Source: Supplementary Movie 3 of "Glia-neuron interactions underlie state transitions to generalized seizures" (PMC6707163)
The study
The authors apply seizure-inducing drugs to zebrafish larvae and use calcium imaging and electrical recordings to follow the activity of neurons and glia across several brain regions.

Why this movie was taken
It shows neurons in the second drug model, pilocarpine, a muscarinic acetylcholine agonist (the main model uses pentylenetetrazole). The fish is Tg(elavl3:GCaMP6s), with the calcium sensor GCaMP6s in all neurons (green, brighter when calcium rises). The methods give 5-day-old larvae for this experiment, paralysed with α-bungarotoxin, embedded in agarose and imaged by two-photon microscopy. 60 mM pilocarpine was applied at the beginning of the recordings, which lasted 120-240 min. One panel; the two frames seen carry no labels, clock or scale bar. Which part of a recording is shown, the playback speed and whether the plane is from a single-plane or volumetric recording are not stated. Many movie frames are repeats.

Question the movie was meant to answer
How does neuronal calcium activity behave over time and across the imaged brain after pilocarpine is applied?

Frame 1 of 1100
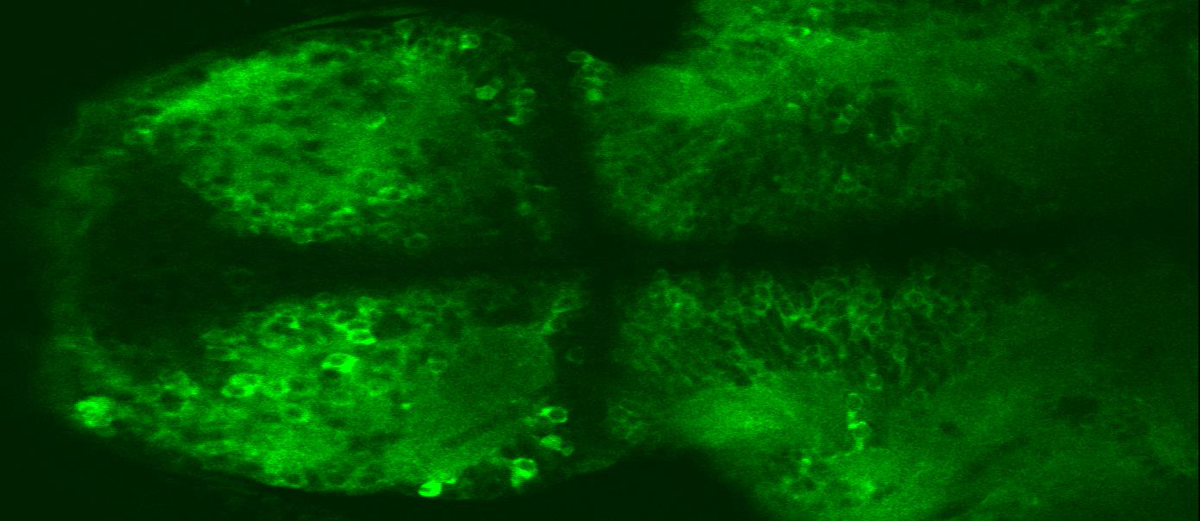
Neurons of a living larval forebrain and midbrain are being read out through cytosolic calcium, which at this moment is moderate both in the telencephalon and behind it, with little tissue near the display limit. The two rounded lobes are the telencephalic hemispheres. Behind the transverse gap lie the paired diencephalic and probably midbrain regions, with cell bodies packed along the midline and smoother neuropil, a mesh of axons and dendrites, further out. Somata appear as rings because GCaMP6s is largely excluded from the nucleus.

Normally, spikes open voltage-gated calcium channels in small, changing sets of neurons, while GABAergic and glycinergic inhibition keeps excitation from spreading. Pilocarpine mimics acetylcholine at muscarinic receptors. In rat sympathetic neurons, Gq-coupled M1 receptors suppress M-type potassium channels and so raise excitability (PMC10287826). The experiment asks whether this drives neurons into shared, spreading activity despite remaining inhibition. Paralysis removes movement, though not the brain's own activity.

Here a minority of telencephalic neurons are bright beside many dim neighbours. Behind the gap, lateral neuropil is about as bright as the inner telencephalon on both sides, and many periventricular somata on one side stand out as rings. One frame cannot separate raised calcium from stronger sensor expression. Since the drug went on at the recording's start, this may not be a drug-free baseline.

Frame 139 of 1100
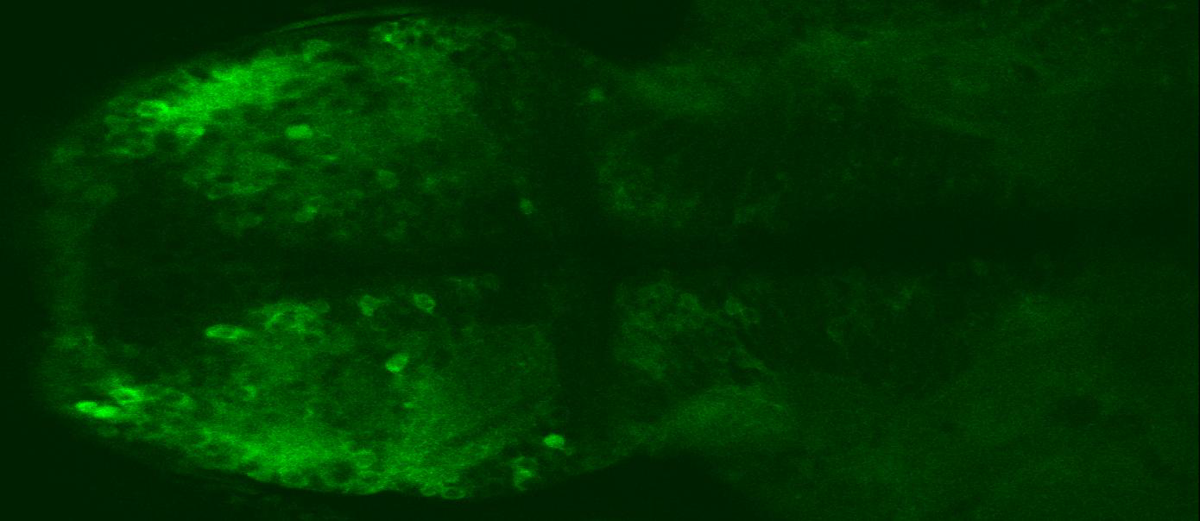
Neurons behind the telencephalon and in its inner part fall together to low calcium within the first few frames, while front lateral telencephalon does not. Lateral midbrain neuropil on both sides loses about 70% of its excess by frame 3 and over 90% by frame 9, then stays on a low plateau. Inner telencephalon loses more than half of its signal above background over the same frames, but one front lateral territory brightens slightly.

Most outlines stay recognisable as they dim, so falling calcium explains this better than a focus shift. A smooth, bilateral fall looks like the tail of one shared response, perhaps to scan onset. Inhibition, or Gi-coupled muscarinic receptors, which reduce transmitter release in other vertebrates, could help hold the plateau.

Within the telencephalon, an elongated neuron near the midline brightens, fades and brightens again, and a round neuron deeper in the same hemisphere flares then dims. Such independent timing indicates local firing. The rear lateral territories of the two hemispheres nevertheless already fluctuate together at low amplitude, with no resolvable lag, which suggests commissural coupling or a shared input. No large surge has spread from there.

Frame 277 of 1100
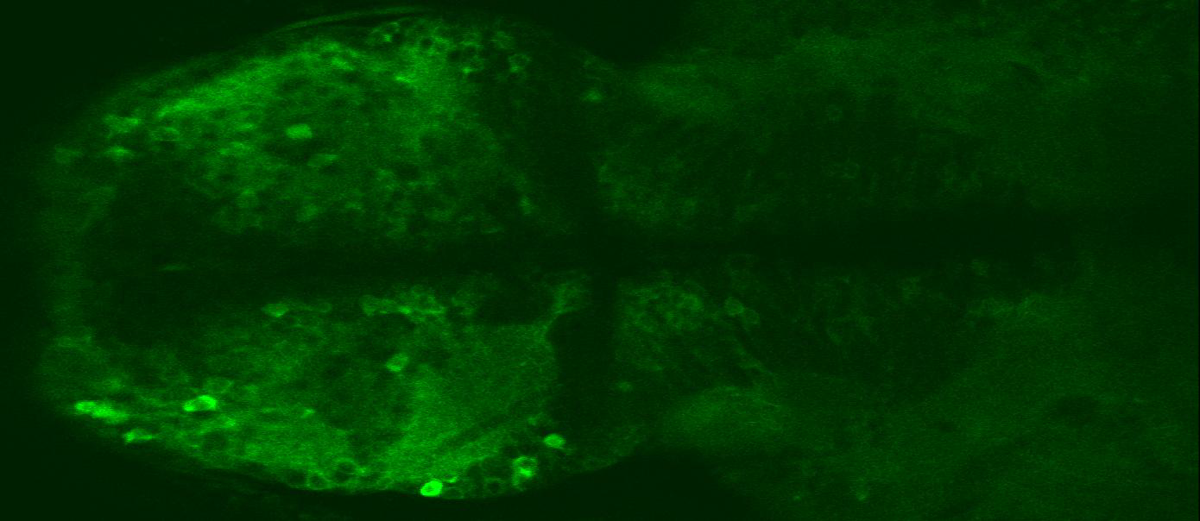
Neurons behind the telencephalon can still be recruited, and near frame 207 they fire together on both sides. In one step, lateral neuropil, radial processes and periventricular somata brighten in both halves, more strongly on one side, and within about six frames they are almost back to baseline. Other rises are smaller and mostly confined to that stronger side. Neuropil and somata rising together point to a brief shared input and a spiking response, then checked by inhibition or loss of drive. The telencephalon shows no matching jump, so this looks like a regional event.

Telencephalic firing remains local. One round neuron flares, fades and flares again, while different neurons near the lateral edge are bright by the end. The front lateral neuropil of one hemisphere weakens, probably from reduced input, although slight focus drift could contribute. Beneath these separate flares, the two rear lateral territories continue to fluctuate together at low amplitude. A few filled cells stay steadily bright, which suggests strong sensor expression or poor health more than firing. If pilocarpine is raising excitability, it has not yet produced a synchronous, brain-wide surge.

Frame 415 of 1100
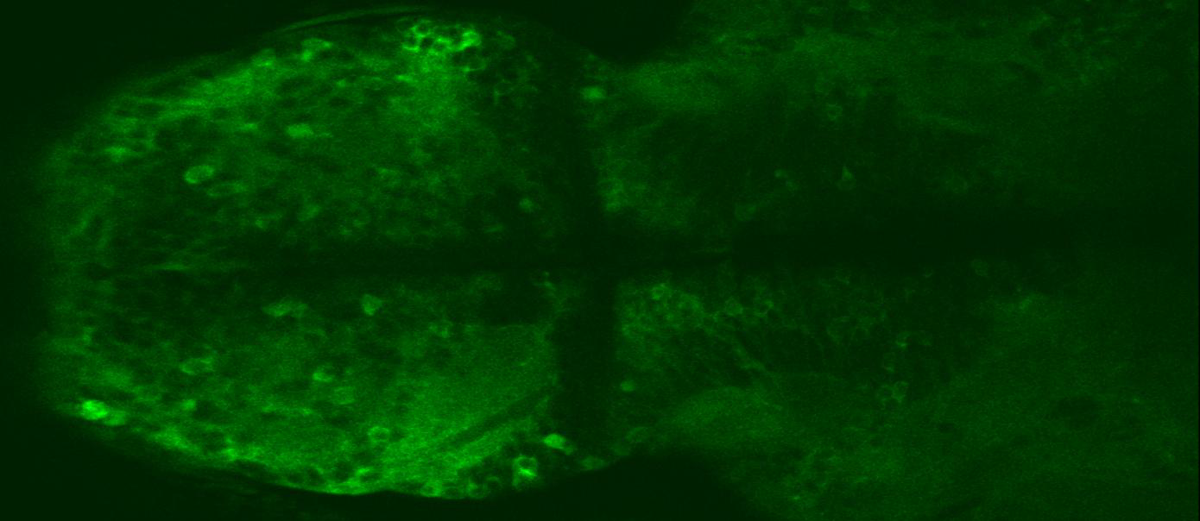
Telencephalic neurons are now firing in clusters as well as singly, but no cluster spreads far. In one hemisphere, neighbouring somata at the front lateral edge brighten together and then dim, while the group further back along the same edge fluctuates and ends strongly bright. In the opposite hemisphere, single cells and a small group near the front flare, while its rear lateral neuropil, a broad wedge, rises and falls partly in step with the rear cluster across the midline. Front and rear groups of one hemisphere show no such link. Neighbours rising together probably share input or excite one another, and the matched rear sites may be joined by commissural axons or a common source. The gap between the two clusters does not show a travelling wave.

Behind the telencephalon, periventricular neurons and their radial processes brighten again, mainly on the same side as before, and a small group at the lateral midbrain edge flares briefly. Most neuropil there remains dim, so recruitment is weak and intermittent. More tissue appears at the front of the telencephalon, where slow focus drift may mimic raised calcium. Pilocarpine may be increasing local excitability, but no seizure-like surge is visible.

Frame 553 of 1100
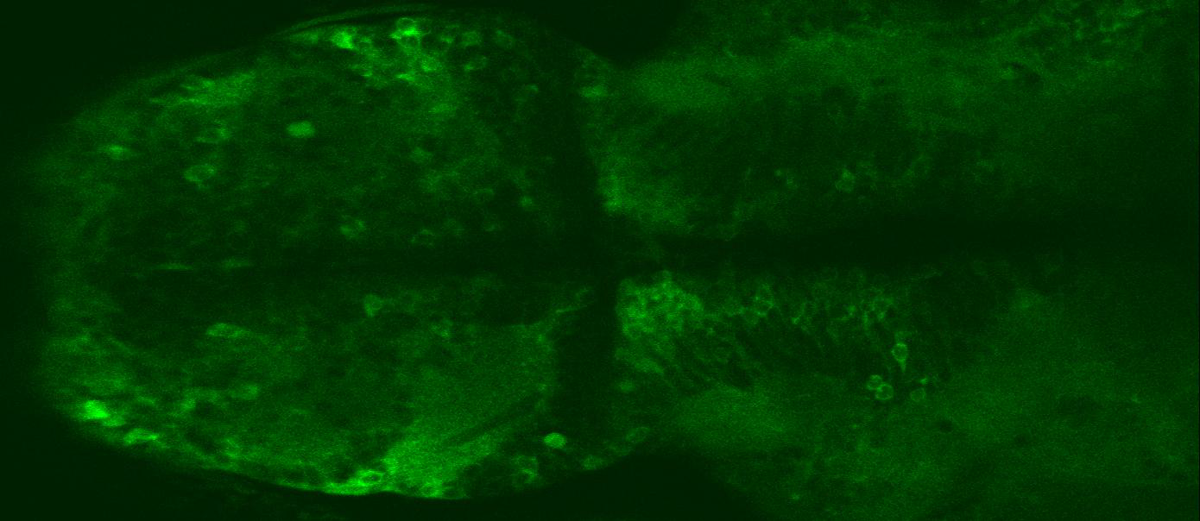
Periventricular neurons behind the telencephalon, on the side active before, are moving from brief flares to more sustained activity. Near frame 420, cells beside the transverse gap flare together on both sides, and afterwards the stronger side brightens gradually and remains bright, so "weak and intermittent" no longer fits this group. Further back, one neuron flares early and fades, and then a few adjacent cells are bright together at the end. This suggests stronger shared drive or coupling, possibly helped by pilocarpine reducing M-type potassium current, but the neighbouring neuropil rises only slightly and the opposite side responds only weakly. Slow drift of the focal plane may add to the gradual part.

The telencephalon still fires in shifting patches. The rear lateral cluster brightens again and then weakens, a group nearer the front flares, and rear lateral cells are bright again at the end. The rear lateral neuropil of the other hemisphere follows the cluster more closely than before, and a neuron near it flares strongly and fades. Meanwhile, diffuse signal falls across much of the inner telencephalon, probably from less background input, although focus drift could contribute. The rear lateral pair is becoming better coordinated, without brain-wide synchrony.

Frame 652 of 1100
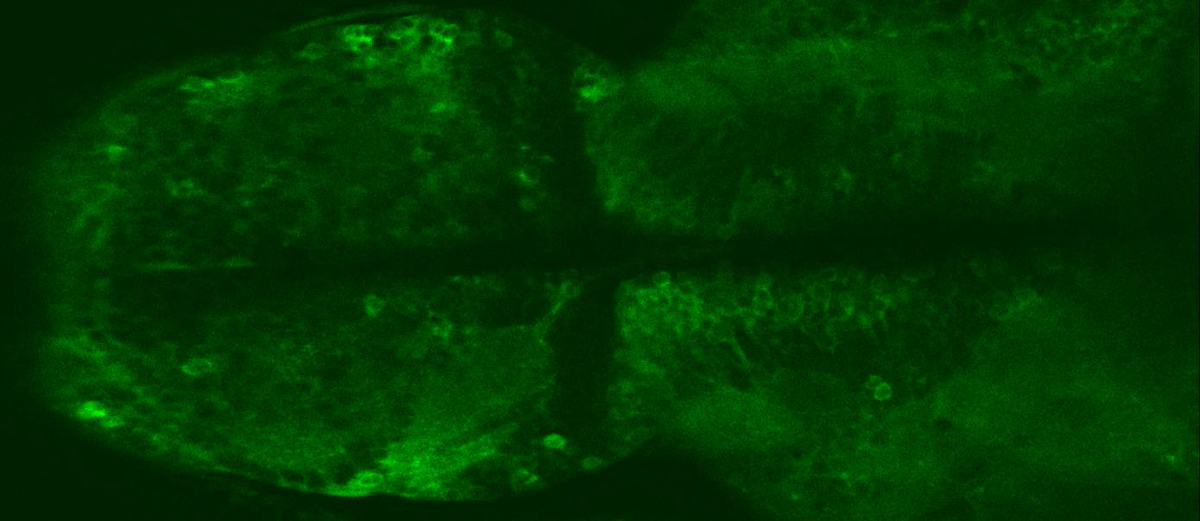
Local networks stay active without recruiting the whole brain. In one hemisphere, the rear lateral telencephalic cluster no longer just flares and fades: some of its somata are bright throughout, though the brightest members change. Neurons here are probably taking turns under shared excitatory drive, with inhibition or adaptation limiting each cell. In the other hemisphere, the rear lateral wedge of neuropil flares briefly near frames 579, 607 and 647, and the cluster fluctuates closely in step with it. The two sites therefore behave as a coupled pair whose shared flares are still modest.

The periventricular group behind the telencephalon, on the wedge's side, keeps brightening slowly, with a sharper rise near 623 that includes lateral neuropil. A group at the lateral midbrain edge on that side flares near 573, and the few bright cells further back dwindle to one. On the cluster's side, a small group at the lateral edge just behind the transverse gap brightens by the end.

Many frontal telencephalic somata appear across the midline more than once, most strongly near 633, then fade. This could be mistaken for a bilateral burst, but cells fill a previously dark cleft that reopens with the same outline, so tissue probably moved through focus, perhaps with some real firing. The inner telencephalic dimming I attributed to less input is therefore more likely a focus shift.

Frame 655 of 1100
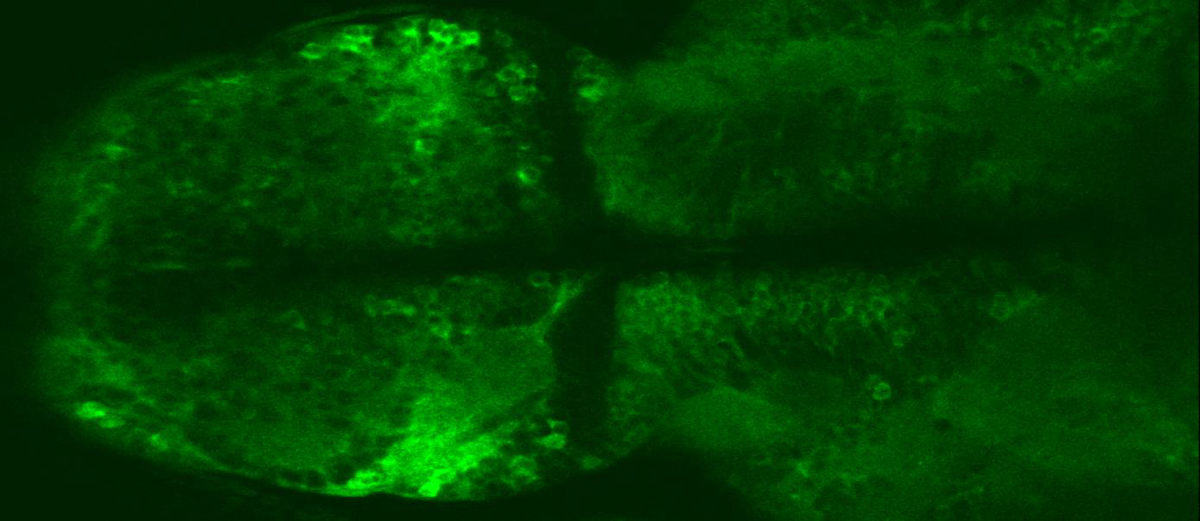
Neurons in the rear lateral telencephalon of both hemispheres now raise calcium together in the first large mirror-image burst of this movie. In one hemisphere, the established cluster brightens as more of its somata join and signal extends inward from it. In the other, the broad wedge of lateral neuropil brightens strongly, with nearby somata following the same trend. Axons and dendrites lighting up along with cell bodies points to a surge of shared synaptic input as well as spiking.

These two sites have fluctuated together weakly since early in the movie, so the burst looks like an amplification of an existing bilateral link, through commissural axons or a common source, more than a new connection. Pilocarpine probably helps by raising excitability at both ends. Neither side can be said to lead from these frames.

The regions behind the transverse gap do not share the surge: their neuropil stays nearly steady, with only a modest rise in some periventricular somata. A slight focus shift swaps some cell outlines, but cannot easily explain matched brightening within preserved tissue borders. Synchrony is therefore bilateral but still regional.

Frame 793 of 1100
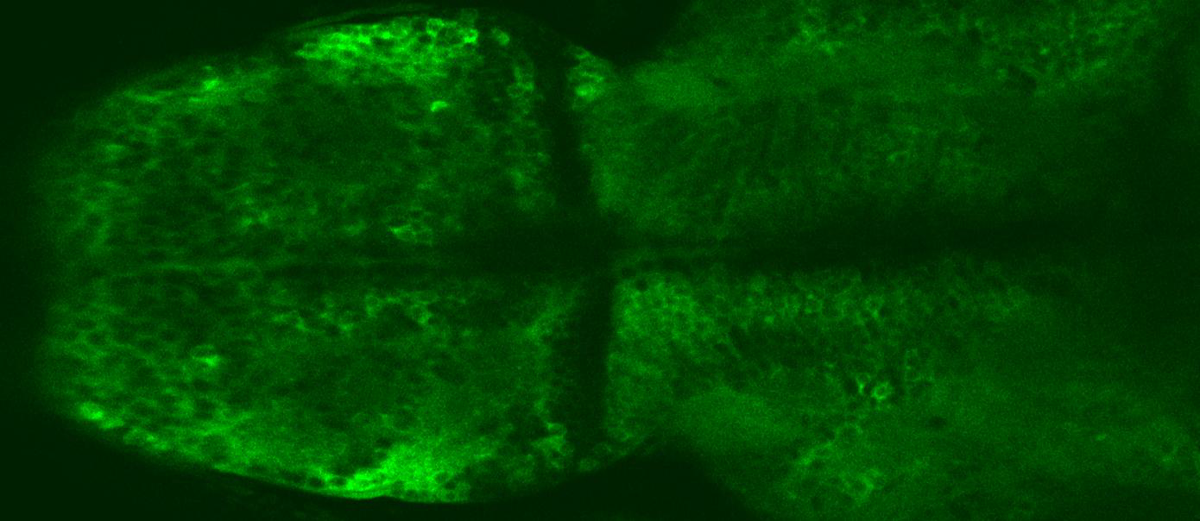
The rear lateral telencephalon is bursting repeatedly on both sides at once. After the first surge drains, cluster and wedge flare together in at least six more clear bursts, near frames 675, 685, 712, 741, 755 and 777, with smaller ones between them and another at the end. Each reaches its peak within a few frames on both sides, without a resolvable lag, and falls back to near baseline. Intervals between the clear bursts vary from about 10 to 30 frames, and the later ones are generally larger, reach further inward and recruit cells along the rear margin.

Such tight timing supports commissural coupling or a common driver. Recurrent excitation probably builds each burst, while adaptation, transmitter depletion or inhibition ends it. Sustained muscarinic excitation could make the bursts recur and grow, though this movie alone cannot show that.

Front lateral neuropil also becomes more active from about 740. In the wedge's hemisphere it flares as the burst of 741 fades, so rear activity may sometimes trigger circuits further forward. Behind the transverse gap, periventricular and midbrain signal creeps upward and barely follows the bursts; slow focus drift may account for part of this. Frontal somata and midline outlines that come and go probably reflect focus more than recruitment.

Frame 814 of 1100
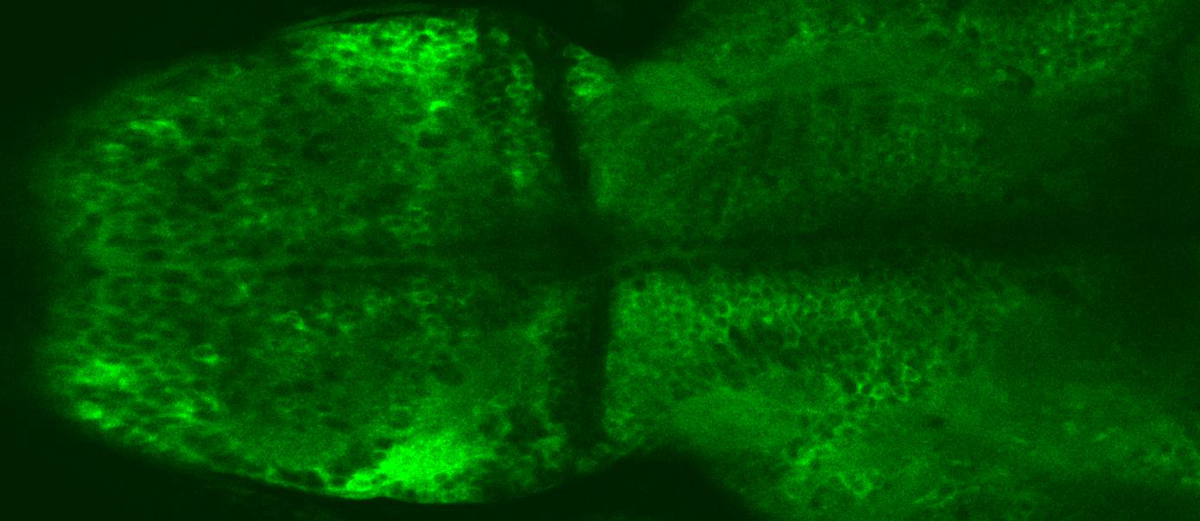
The rear lateral telencephalon keeps bursting, and its bursts are becoming stronger and wider. Calcium dips on both sides, surges to a larger bilateral peak near frames 799 to 801, drains away, then surges again by the end. At the first peak, signal spreads inward through the neuropil, and a band at the rear margin beside the transverse gap joins, most strongly on the wedge's side. Shared timing supports commissural coupling or a common driver; recurrent excitation probably builds each burst, and adaptation, transmitter depletion or inhibition ends it.

Between surges, patches further forward along the lateral edge flare, twice in the wedge's hemisphere and more weakly opposite. They may be separate networks released when the rear ones quiet, or late recruits; a travelling wave is not resolved.

Behind the gap, a lateral midbrain patch on the wedge's side brightens between the telencephalic peaks, near 807 to 811, with a smaller rise opposite, and periventricular somata end modestly brighter. This activity falls in the trough of the telencephalic cycle, so the midbrain is becoming excitable without yet bursting in time with the telencephalon.

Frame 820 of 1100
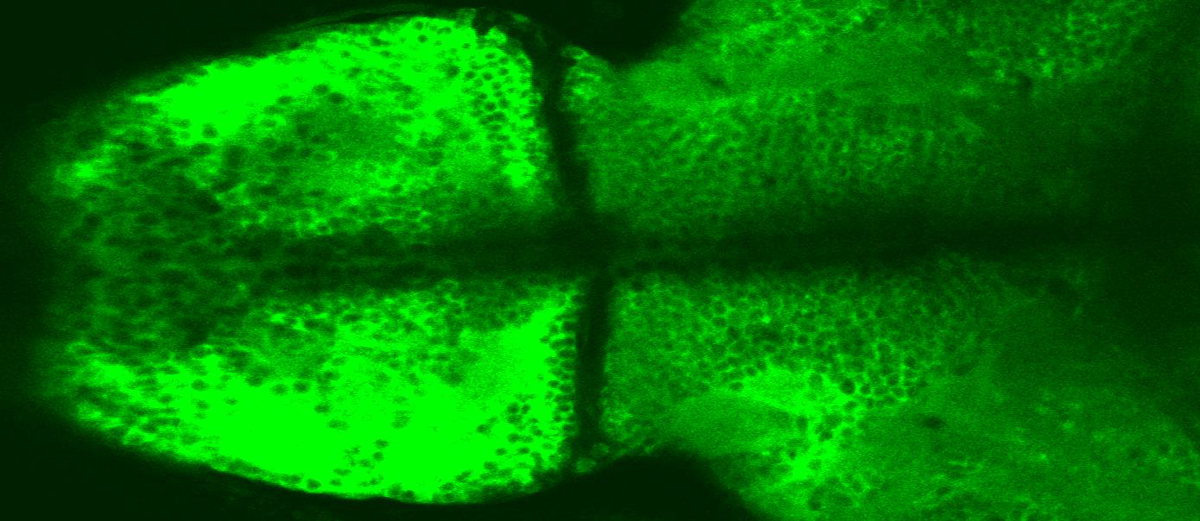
The telencephalon's local bursts have now escaped into a near-hemisphere-wide seizure-like event on both sides. Rear neurons and neuropil in both hemispheres surge abruptly, from the lateral patches inward to the rear margin. After a brief plateau, front lateral neuropil ignites in the wedge's hemisphere, then in the opposite one, while inner somata join. This order supports the front patches as late recruits, and makes stepwise rear-to-front spread visible where I could not resolve it before.

Recurrent excitation probably overwhelmed inhibition in the rear network, then recruited front circuits through axons once they crossed threshold; commissural input could explain the second side's delay. Neuropil and packed somata brighten together around dark nuclei, so most neurons there seem engaged. The reopened midline marks a focus shift, too small to explain this.

Frontal medial tissue stays dim. Behind the gap, lateral midbrain neuropil and adjacent periventricular cells on the wedge's side brighten late, most clearly at the end, suggesting the event is beginning to spill beyond the telencephalon, though not brain-wide.

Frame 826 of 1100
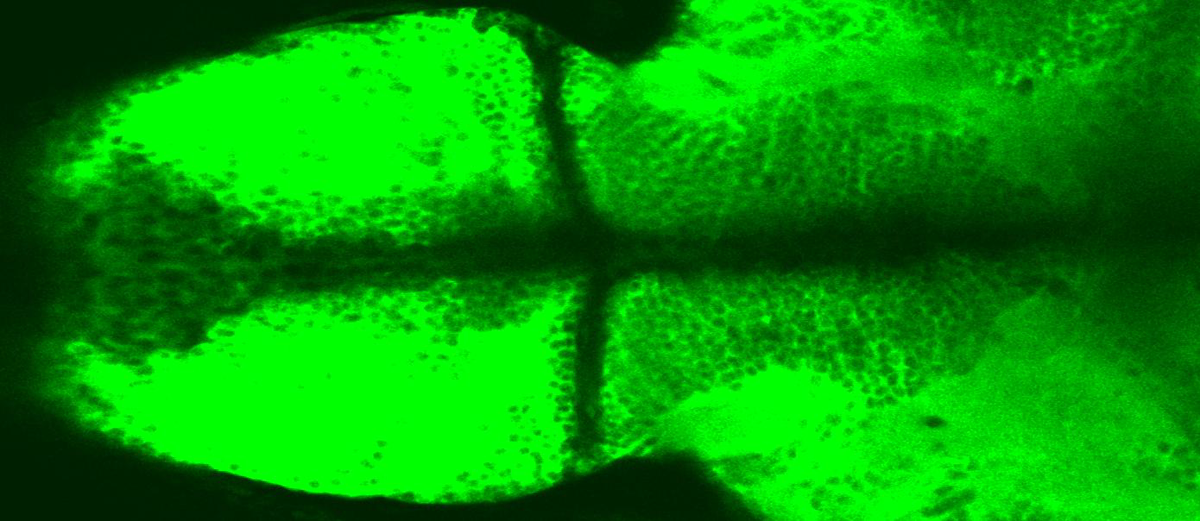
The seizure-like event has now generalised to both sides of the imaged brain, though not to every cell group. Lateral midbrain neuropil on the wedge's side, with cells at its edge, ignites first, and the opposite lateral midbrain follows more weakly, one step later. The still-unfilled inner and rear parts of both telencephalic hemispheres then jump, leaving them near-uniformly bright. Neuropil further back is also raised, most on the wedge's side. The telencephalon holds its high level, while the wedge-side midbrain peak is brief and already slipping by the end.

The rear telencephalon had ignited several frames before the midbrain, and its front was already bright, so the order fits a forebrain event that spreads backward. The final telencephalic filling comes with or just after the midbrain surge, so return excitation or a shared driver may complete it once pilocarpine-raised excitability outruns inhibition. Display saturation hides which region peaks highest and probably masks many nuclei.

Periventricular somata brighten less, though clearly more on the wedge's side, and frontal medial tissue stays dim behind a sharp border. These cells may be less connected, immature or better inhibited, so strong neuropil signal nearby could partly be incoming axons rather than local firing.

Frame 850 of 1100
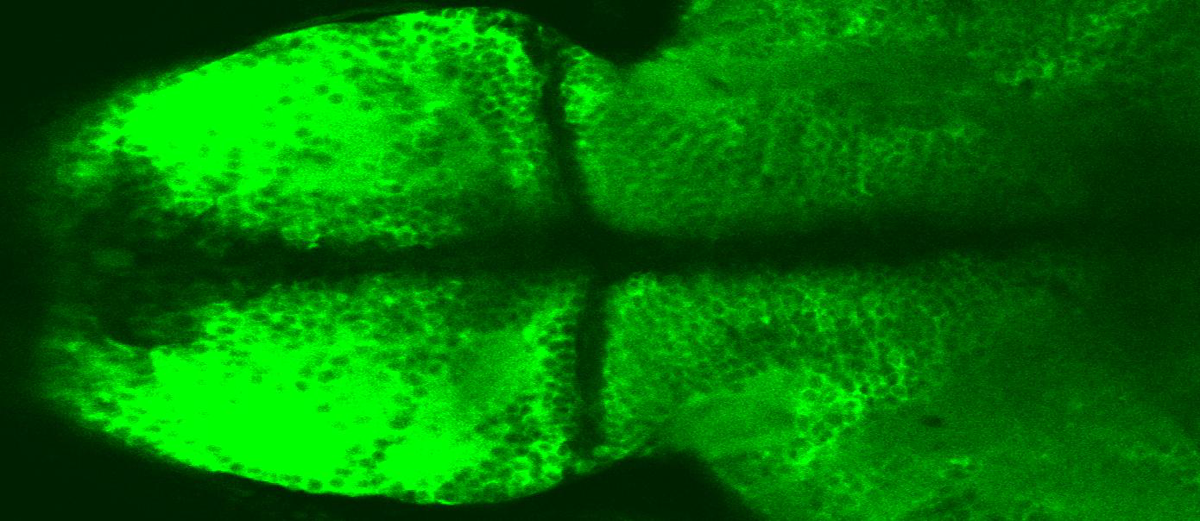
The generalised seizure-like event is ending, and neurons are clearing calcium at different rates. Lateral midbrain neuropil on both sides and the neuropil further back drop steeply first, then decline slowly. The telencephalon fades more gradually: dark nuclei reappear from the rear and inner margins, while front lateral territory remains saturated. Clearing thus begins in the region that led the earlier rear-to-front spread, though a higher hidden peak could also keep the front bright longer.

The smooth fall without renewed flares suggests synchronous firing has stopped or greatly weakened, probably through potassium currents, transmitter depletion or recovering inhibition. Pumps and exchangers then remove calcium, and GCaMP6s's slow decay prolongs the signal.

On the wedge's side, somata bordering the midbrain neuropil stay bright after it drains. This weakens my suggestion that signal there was partly just incoming axons: these cells probably fired too, and their larger volume may clear calcium more slowly. Frontal medial outlines vanish as a cleft opens, probably a focus shift.

